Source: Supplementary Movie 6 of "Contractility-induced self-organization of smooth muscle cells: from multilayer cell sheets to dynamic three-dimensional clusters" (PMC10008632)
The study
Smooth muscle cells grown on flat surfaces can form three-dimensional clusters. The authors seed cells at different densities, film them by time-lapse microscopy and compare what they see with physical models.

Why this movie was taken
It is one of a series covering different stages in the life of a cluster, and it follows one cluster that has already formed, together with the cell layer around it. The cells are bovine aortic smooth muscle cells, passage 3-10; no drug treatment is mentioned for this movie. The seeding density and the substrate (culture plastic or fibronectin-coated glass) are not stated for it. It is a single panel of transmitted light (the paper says both bright-field and phase contrast), 10X objective, with no fluorescent marker. The large dark body is the cluster. Frames are 20 min apart; the printed clock (hours:minutes) runs from 00:00 to 24:20 h. Scale bar 100 µm.

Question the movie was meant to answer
What happens over about a day to the size, shape and position of a formed cluster, and to the cells around it?

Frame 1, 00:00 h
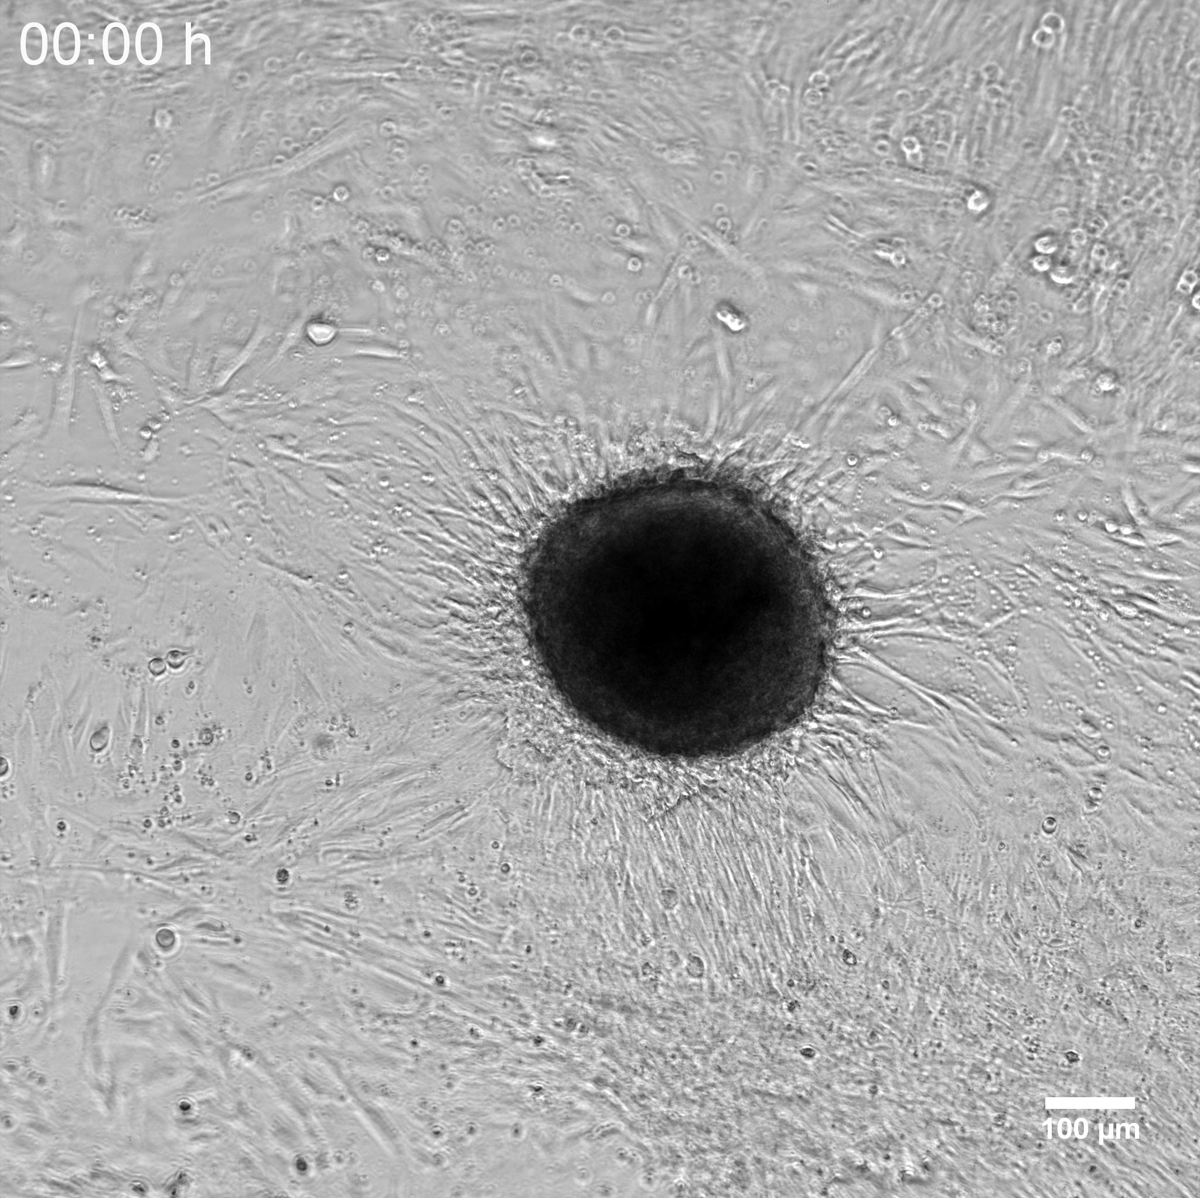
Aortic smooth muscle cells are contractile: actomyosin pulls on the substrate through integrin adhesions and on neighbours through cadherin junctions. In other cultures, when cell-cell tension outweighs adhesion to the substrate, a dense sheet can tear, retract and round up into a multicellular aggregate. The aggregate then behaves somewhat like a drop under surface tension, although matrix and active contraction also hold it together. This movie asks what follows: whether such a cluster keeps compacting, spreads back out, takes in or releases cells, or is pulled along by the layer around it.

Here the cells have already built a compact, nearly round body about 330 µm across, thick enough to block most of the transmitted light, with a smooth contour that suggests tension at its surface. It is still tied to the layer: elongated cells radiate from almost its whole edge, and a rough collar of crowded cells or matrix clings to its base. On one flank these cells form discrete strands with open spaces between them, while below they lie as a dense parallel array. This alignment probably reflects traction between cluster and layer, but a single frame cannot tell cells being drawn in from cells crawling out. Farther away, spindle cells lie in patches of differing orientation and density, among scattered rounded cells, which may be dividing, dying or loosely attached.

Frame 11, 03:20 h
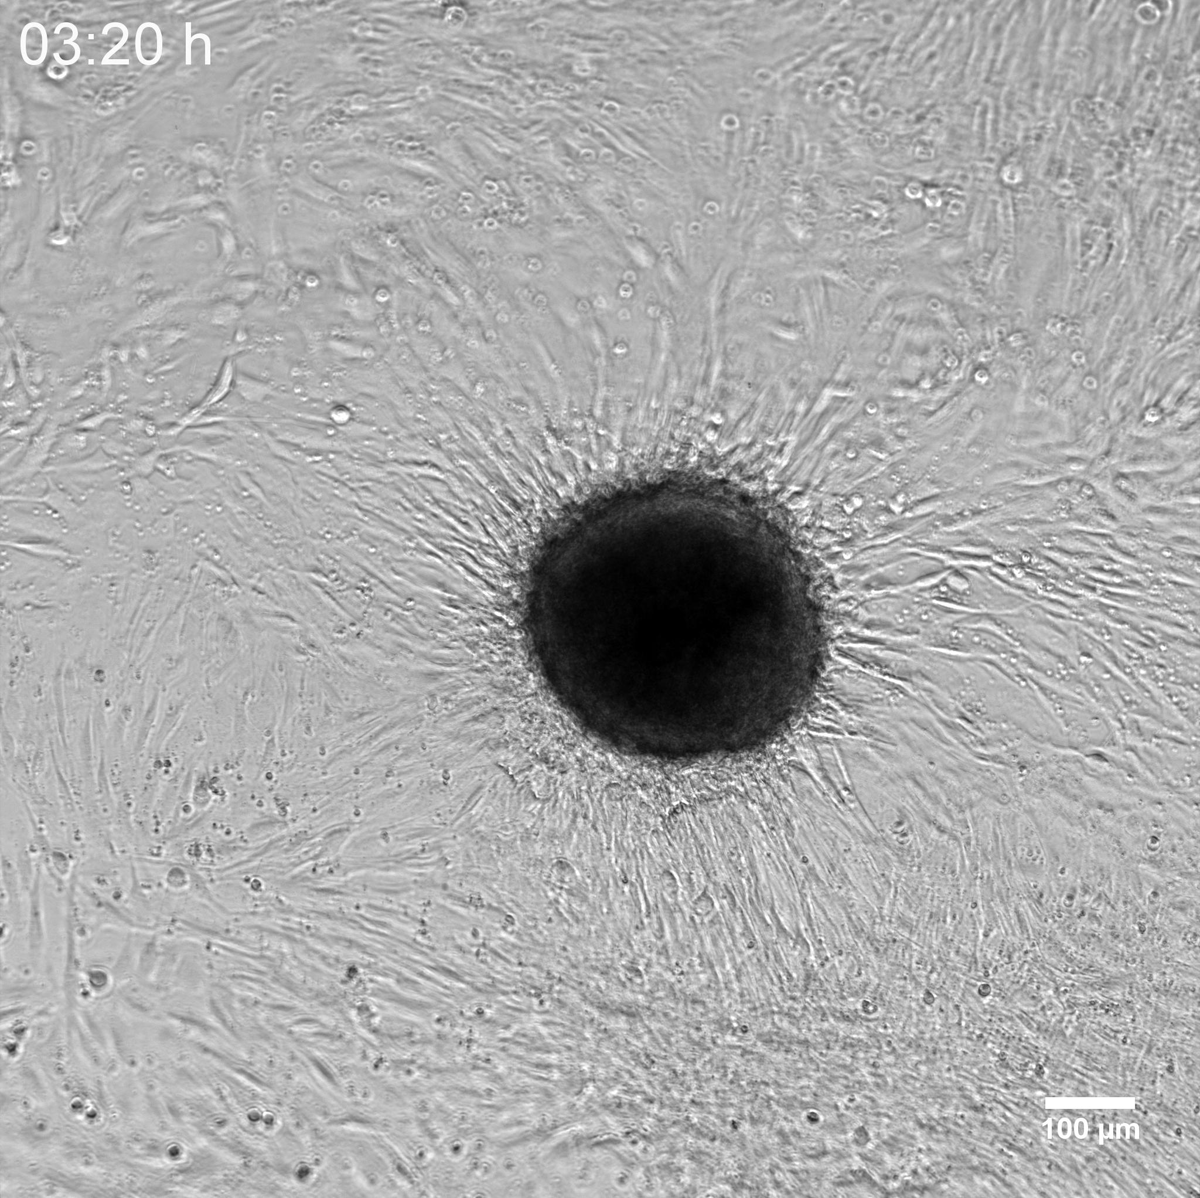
The cluster is close to a mechanical steady state while the cells around it reorganise. Its diameter is still about 330 µm, its outline is still round, and its centre has barely moved. Any narrowing is about 1%, too little to call compaction. Pulls from opposite sides probably nearly cancel, while surface tension and internal matrix hold the shape.

The attached cells are more dynamic. Above the cluster, elongated cells now form clearer radial rows where a rough collar dominated before, and on the open flank more strands fan outward, partly filling the spaces. One strand at the lower edge of that flank lengthened, then looked shorter by the end, as if adhesions were being made and released. On average, the cells within roughly 130 µm of the edge creep toward the cluster at about 3 µm/h, fastest on the open flank and hardly at all on the opposite side, while the layer farther out moves much less. This favours layer cells being drawn in under tension over net crawling outward, although single cells may do either, and none is seen entering the cluster.

Many rounded cells farther out change position between frames, which favours loose attachment for those.

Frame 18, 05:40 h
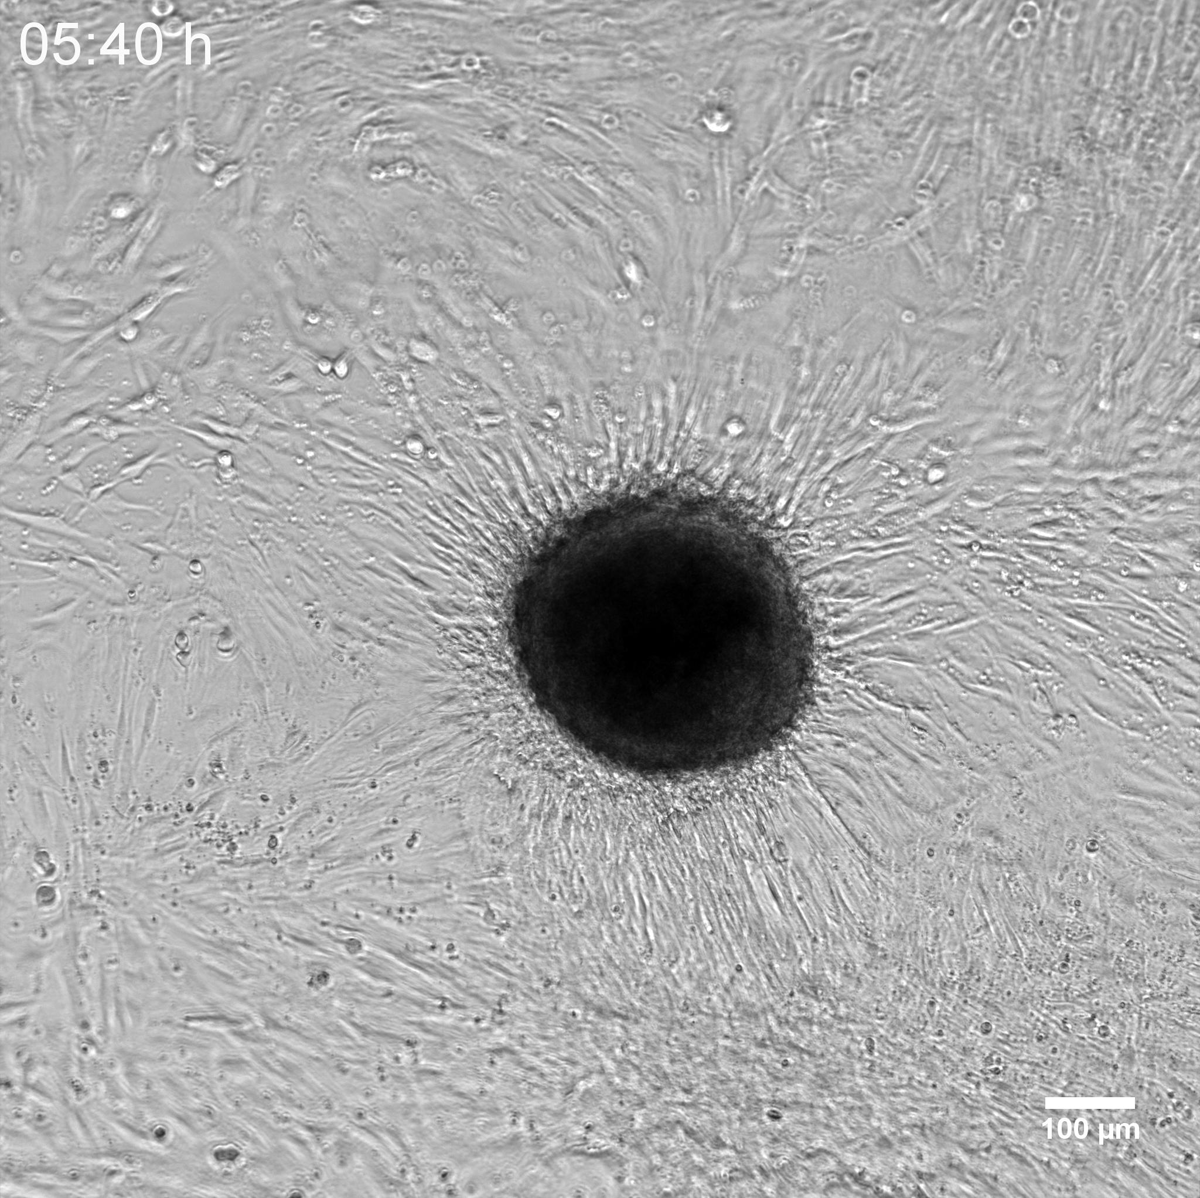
The cluster has begun to move slowly as a whole, without compacting or spreading by more than about 1%. It is still about 330 µm across and nearly round, but relative to the surrounding layer its centre has shifted roughly 13 µm, mainly toward the dense collar at its base, at about 5 µm/h. Distant cells and debris jump left together with it by about 8 µm around 05:00, so that part of its apparent leftward shift is stage movement. The opposing pulls that nearly cancelled earlier now seem slightly unbalanced, and the collar below has narrowed as the cluster edge approached it.

On the trailing side, the radial rows above reach farther out and look straighter. The strand at the lower edge of the open flank has lengthened into a thin, straight line, as expected of a cell under tension, while the looser strands above it have become finer and more evenly spread. Cells close to the edge still creep inward at about 3 µm/h. Stronger traction ahead, or weaker adhesion behind, could each move the cluster; shape alone cannot separate them. Near-constant size argues against large net gain or loss of cells.

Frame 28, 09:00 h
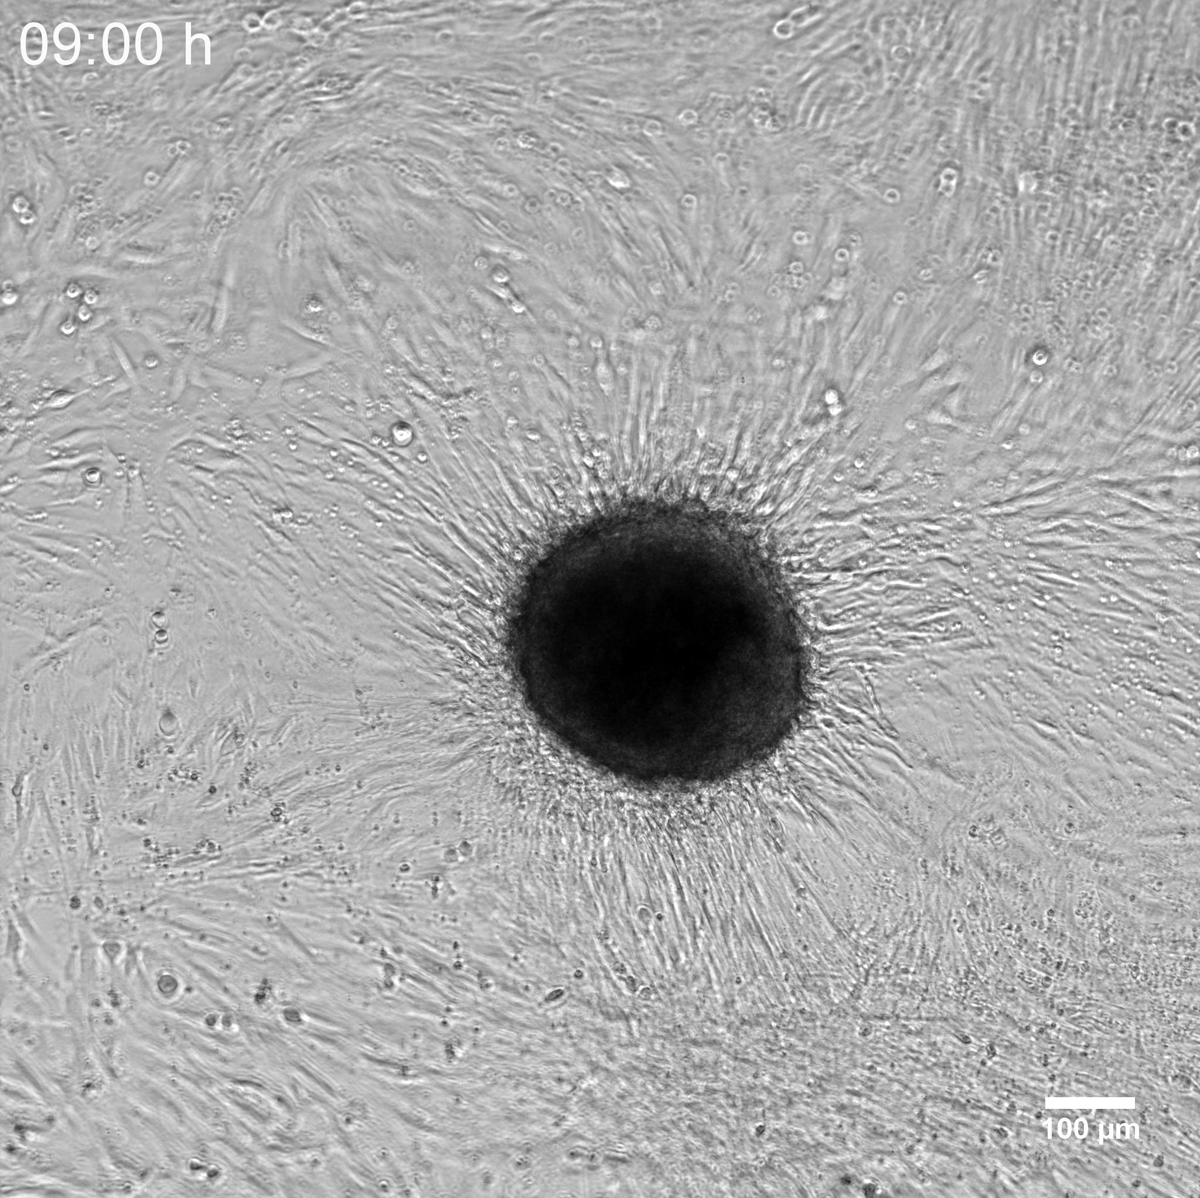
The cluster's drift has nearly stalled. It moved another 15 µm or so toward its base, mostly in the first hour and a half, then held its place while remaining nearly round and close to 330 µm across. Such a burst and pause fits a brief imbalance of traction that was then restored, rather than steady hauling in one direction. Without visible compaction or spreading, surface tension and internal matrix probably still set its size.

The attachments keep turning over. The long straight strand on the lower open flank lost its distinct outline by about 07:20, so that cell probably released or relaxed, though the view cannot show which. By the end, other slender cells extend from the flank just above it. On the upper side, radial rows are longer and reach farther into the layer, extending the cluster's alignment outward. Rows under tension or cells migrating along them would look alike here, and the steady cluster size gives no sign of large net exchange.

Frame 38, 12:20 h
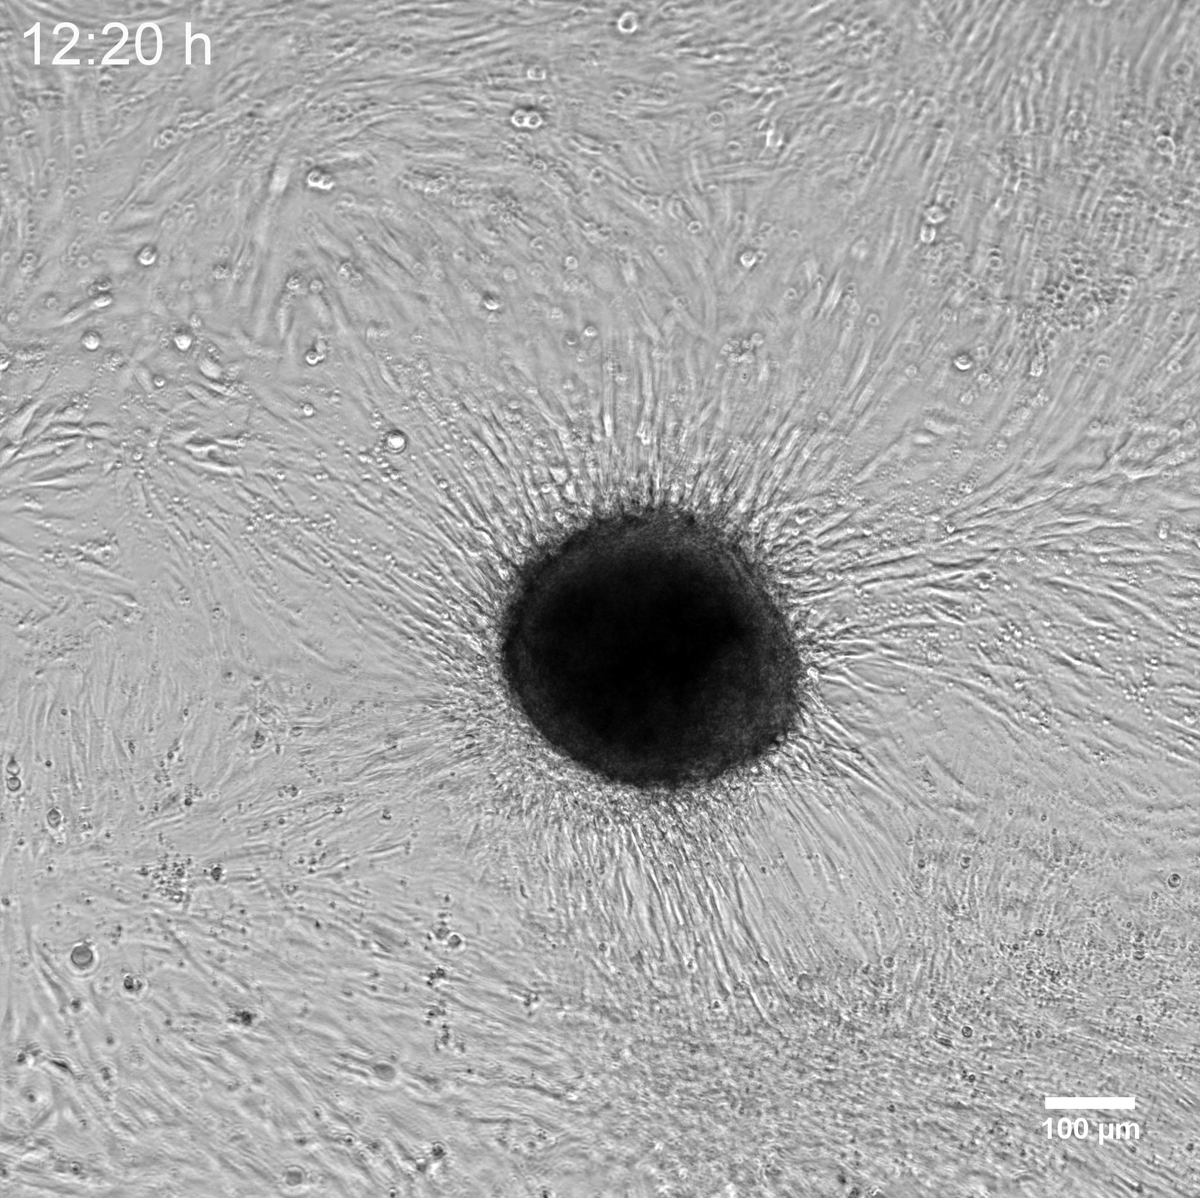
The cluster creeps on at a similar slow pace but turns: its downward drift ends by about 11:00, and it now moves mainly left, away from the open flank. Its centre moved only about 11 µm in over three hours, with a mean diameter near 325 µm, so the traction imbalance has changed direction without large compaction or spreading.

The cluster now has a blunt corner on its lower open flank, most evident from about 10:40 onward. Slender cells fan out from that region, so they may be anchoring the surface locally and pulling it out of round. Uneven packing inside the cluster could look the same. That the corner lasts for hours suggests the cluster is not a simple fluid drop that quickly rounds up.

The lower open flank is also thinning. From about 10:40, clear spaces open between its strands, and by 12:20 sparse, straight cells cross a widening pale patch. Cells next to the cluster here are carried toward it at roughly 9 µm/h, while the layer farther out moves slightly away, so this part of the fringe is probably being stretched. One cell in the patch rounds up and appears to divide at 11:20, so proliferation continues here. The upper rows become denser and more strictly radial, so order is strengthened there while the lower flank loses cover.

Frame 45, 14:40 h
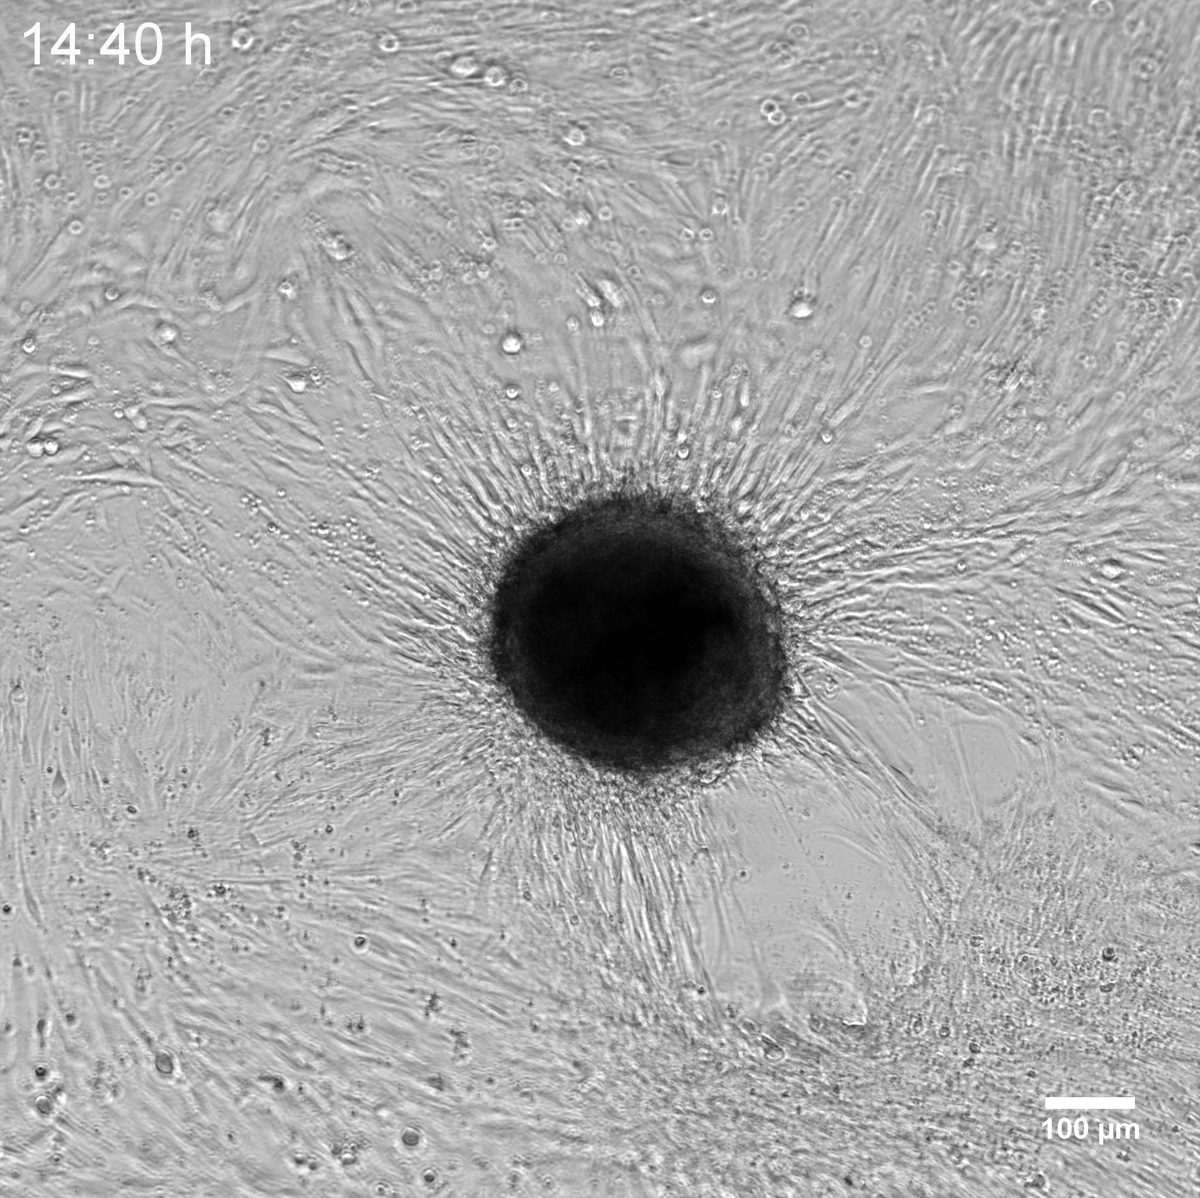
The cell layer tears beside the cluster: attachments linking its lower open flank to the surrounding sheet give way. From 12:40 to 13:20 the already thinned cells there become still sparser, straight strands, as expected under rising tension. By 14:00 most are gone, leaving a gap with a curved outer border that reaches about 250 µm. A second, smaller clearing opens higher on that flank. Between them, a bundle from the blunt corner still bridges the cluster to the layer, and dense strands survive below it.

The two sides of the tear part: cells next to the cluster are carried toward it at about 13 µm/h, while those at the far side move outward at about 8 µm/h. That fits rupture of stretched cells, each remnant retracting to its own side. Probably adhesions or junctions failed under actomyosin tension; cells simply crawling away seems less likely at this speed.

The cluster shifts about 20 µm up and left, away from the gap and mostly after 13:20, speeding up to about 15 µm/h as the gap opens. Upward movement begins by about 12:40, while the strands are thinning. This timing suggests the lost strands had been pulling on it, so the opposing rows now dominate. The cluster is near 320 µm across, so retracted cells did not measurably enlarge it. Faint, thin sheets at the gap's far edge may be cells beginning to respread.

